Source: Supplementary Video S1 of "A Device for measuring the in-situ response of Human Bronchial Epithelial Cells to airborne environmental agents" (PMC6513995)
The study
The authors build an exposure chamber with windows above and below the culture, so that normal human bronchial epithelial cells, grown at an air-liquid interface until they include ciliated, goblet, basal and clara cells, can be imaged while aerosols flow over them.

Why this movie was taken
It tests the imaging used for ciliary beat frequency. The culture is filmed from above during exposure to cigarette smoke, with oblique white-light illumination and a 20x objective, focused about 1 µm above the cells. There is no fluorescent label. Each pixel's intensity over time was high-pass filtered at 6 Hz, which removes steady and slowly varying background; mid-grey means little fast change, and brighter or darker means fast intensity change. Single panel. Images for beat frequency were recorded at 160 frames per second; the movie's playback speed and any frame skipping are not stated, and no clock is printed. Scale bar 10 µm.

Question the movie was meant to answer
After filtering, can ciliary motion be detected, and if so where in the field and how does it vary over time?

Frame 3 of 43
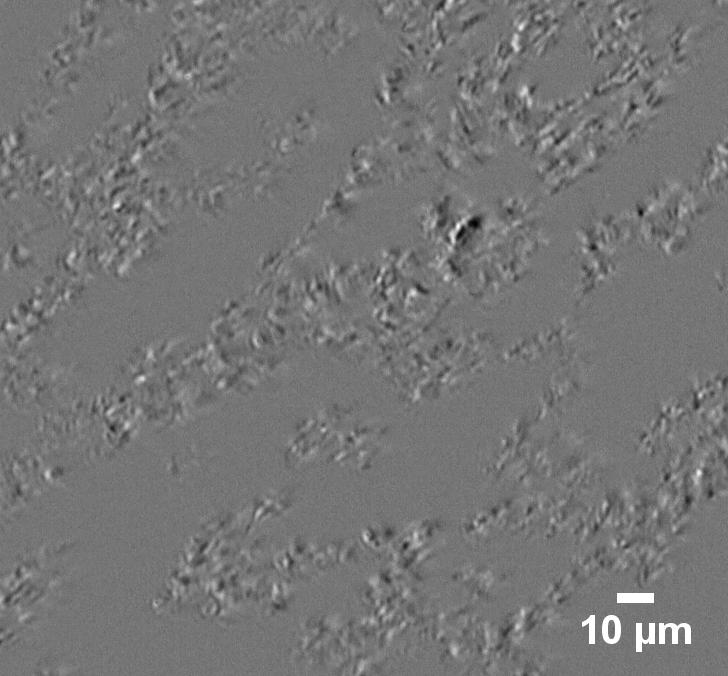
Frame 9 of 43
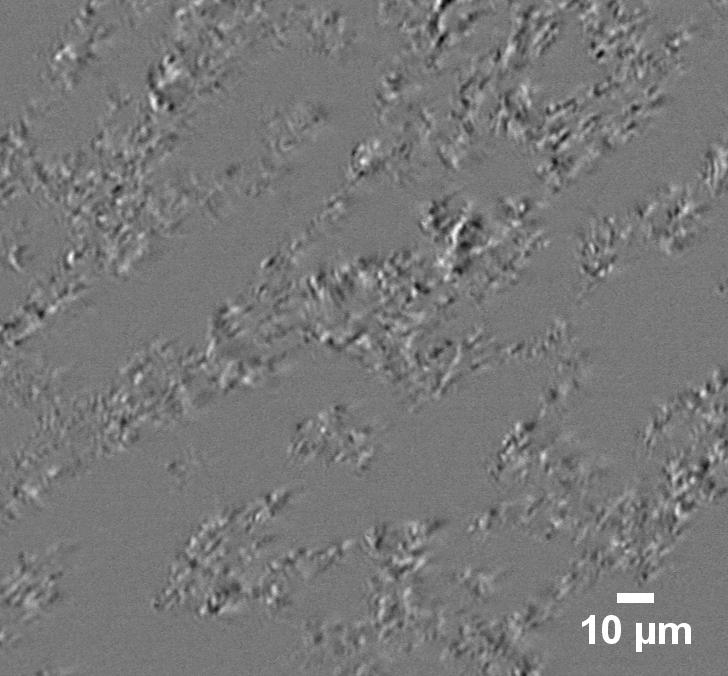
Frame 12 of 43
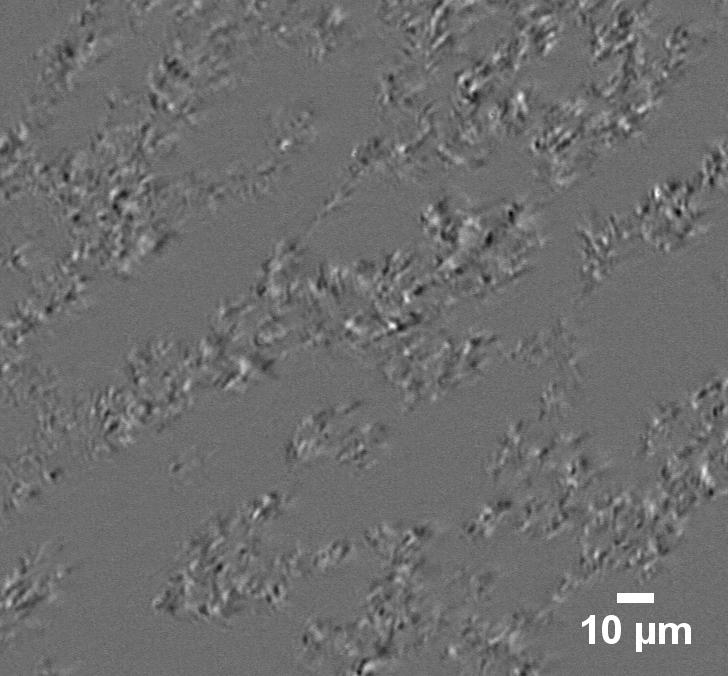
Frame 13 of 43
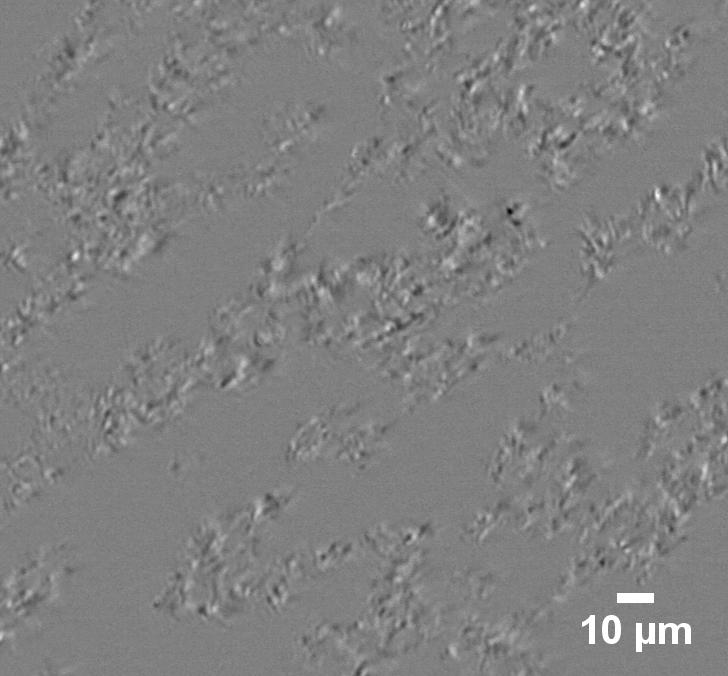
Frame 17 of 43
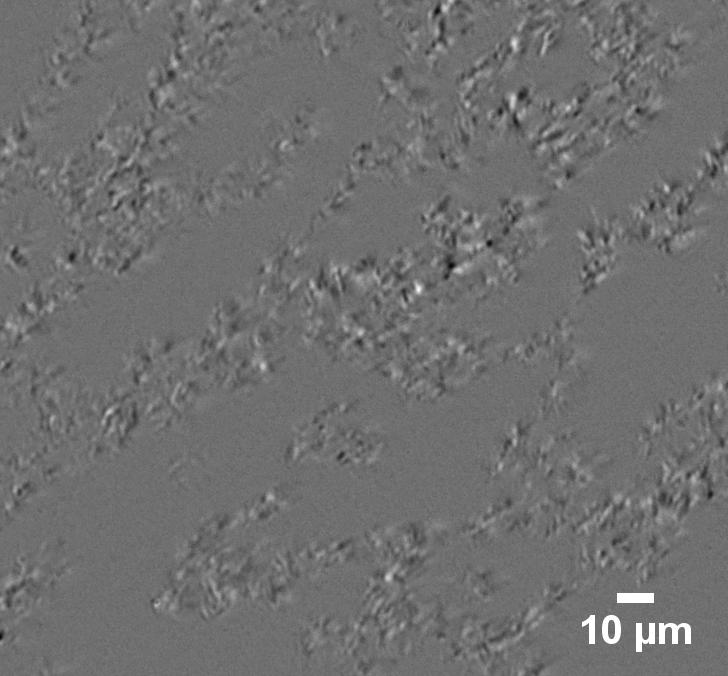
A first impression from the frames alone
Arc and dark spot keep a fixed firing order, while the edge spot a similar distance from the arc drifts. Frames: the arc site flares near frames 3, 9, 15, 21, 27, 33 and 39, sometimes bright instead of dark. The dark spot flares one frame later, near 4, 10, 16, 22, 28 and 40, and is seen at 35 rather than 34. This order holds across the clip, while the edge spot, about 11-12 µm from the arc on the other side, slips relative to both. Inference: a phase-locked domain may end between the arc and the edge spot, within about one cell diameter. The notes treated these flashes singly and once only ruled out debris hopping between arc and spot; the constant order is a different clue, consistent with a short travelling wave or one mucus mass heaved across two tufts each beat.

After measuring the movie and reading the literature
Neighbouring airway cilia beat at different speeds
In one film of human airway cells, two flickering cilia sites 12 µm apart keep the same order over seven beats at nearly the same rate, while a third site just as near beats about 18% faster and gains almost a whole beat; the film has frames missing, and it cannot show that the first two are truly coupled.

The first reader saw something real, but its meaning is more modest than proposed. Over seven beats the arc darkens before the dark spot in 7 of 7, with a strong dark dip in 6 of 7. The edge spot, equally close to the arc, slips against both.

What could not be shown comes first. Nothing here demonstrates coupling. If neighbours were physically locked, nearby pixels of the same frequency should hold phase better than distant ones that merely share it. They hardly do: mean locking is 0.89 at 11-14 µm and 0.88 beyond 40 µm. With about seven beats, 'locked' and 'equal rate' look alike. Arc and dark spot even drift by about 34 degrees. Washing away mucus, marking cell borders, a smoke-free film and the full recording are not available; the other four movies show no cilia.

The clip's clock is also misleading. Frames match in bursts of up to three, then jump at the same moments in every quarter of the field. Unrelated cilia cannot jump together, so frames are missing. A whole-frame gap model fits about ten times better than even spacing and places 43 frames in about 90 camera intervals, with or without the central patch. In 5 of the 6 strong cycles the 'one frame' step crosses a gap.

What remains is a frequency difference. Assuming 160 frames per second inside bursts, the arc beats near 12.5 Hz and the edge spot near 14.7 Hz, a ratio of 1.18 that survives jittering every gap. The edge spot gains about 330 degrees on the arc; because all sites share the same frames, bad timing alone cannot create this. The dark spot trails the arc by about a quarter of a beat. The boundary lies between arc and edge spot, but only to within about 5 µm: my earlier sharp step was partly an effect of choosing the strongest frequency, since blending the two signals gives the same jump.

The likeliest reading is ordinary: cells, or small groups, beat at their own rates. A mucus mass or a short wave could contribute; neither was tested decisively. The paper pools frequency over the field and shows no map or phase. Patchy frequency is reported in human airway cultures, and frequency patches with local coherence in zebrafish nose. This adds one example in one clip, plus a caution: the movie should not be read frame by frame as uniform time.

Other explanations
1) Missing frames make the pattern: rejected for drift and order, because all sites share the same frames; accepted for the 'one frame' lag and probably for frame 35 (the brief dip was due around the 69-73 gap). About 0.05 as the full explanation.
2) One mucus mass heaved across two tufts: a dark/bright pair beside the dark spot (445,263 and 457,269) swings in opposition, as a tilting blob would under oblique light; cilia alone can do this. Untested. About 0.2 as a contributor.
3) Short travelling wave: some phase gradient from arc to dark, but irregular steps, contrast-sign ambiguity, and 'left' 22 µm away does not continue the lag. About 0.2.
4) Truly phase-locked domain ending before the edge spot: the frequency difference fits, but nearby pairs lock hardly more than distant pairs of equal frequency, and arc-dark drifts by about 34 degrees. About 0.2.
5) Cilia of a single cell or two cells with similar frequency: fits; no cell borders visible. About 0.35. Rivals 2-5 can overlap.
6) Smoke effect: no control cilia film; cannot tell.

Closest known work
Nearest: PMC13672628 (passages opened): 65 airway air-liquid cultures from 20 healthy people, patchy beat-frequency map, frequency correlation length, patchwork coordination. Same: culture type and patchy frequency. Differs: statistics over cultures; it judges frequency discontinuities unlikely to be the main cause of lost coordination.
PMC9940908 (passages opened): zebrafish nose, frequency patches, coherence domains sharing one frequency, frequency heterogeneity limiting synchrony. Differs: species, long recordings, and it separates coherence from chance equal frequency, which this clip cannot.
PMC6467870 (passages opened): human airway cultures; mucus washing shortens coordination length. No washing here.
PMC5799192 (passages opened): human bronchial cultures, frequency map; cilia of one cell share a frequency.
PMC8827335 (passages opened): wave fields in excised tracheas, weaker match.
PMC11870595 (abstract only): ciliated-cell domains in brain ventricles.
Left as new: only this one example, and the missing frames in this movie.

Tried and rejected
Even frame timing. One frame as a real delay. My earlier claim of a step within about 2 µm: withdrawn after the blend test. True coupling: near and far matched-frequency pairs lock alike. Uniqueness of the pair: 9% of pixel pairs 11-14 µm apart lock at 0.95 or more and 37% differ by over 1.9 Hz; pixel pairs are not independent. Aliases: secondary frequency peaks are weak, R2 at most 0.23. Clean travelling wave: not established. Not run: mucus wash, cell-border label, full 512-frame recording, smoke-free control.

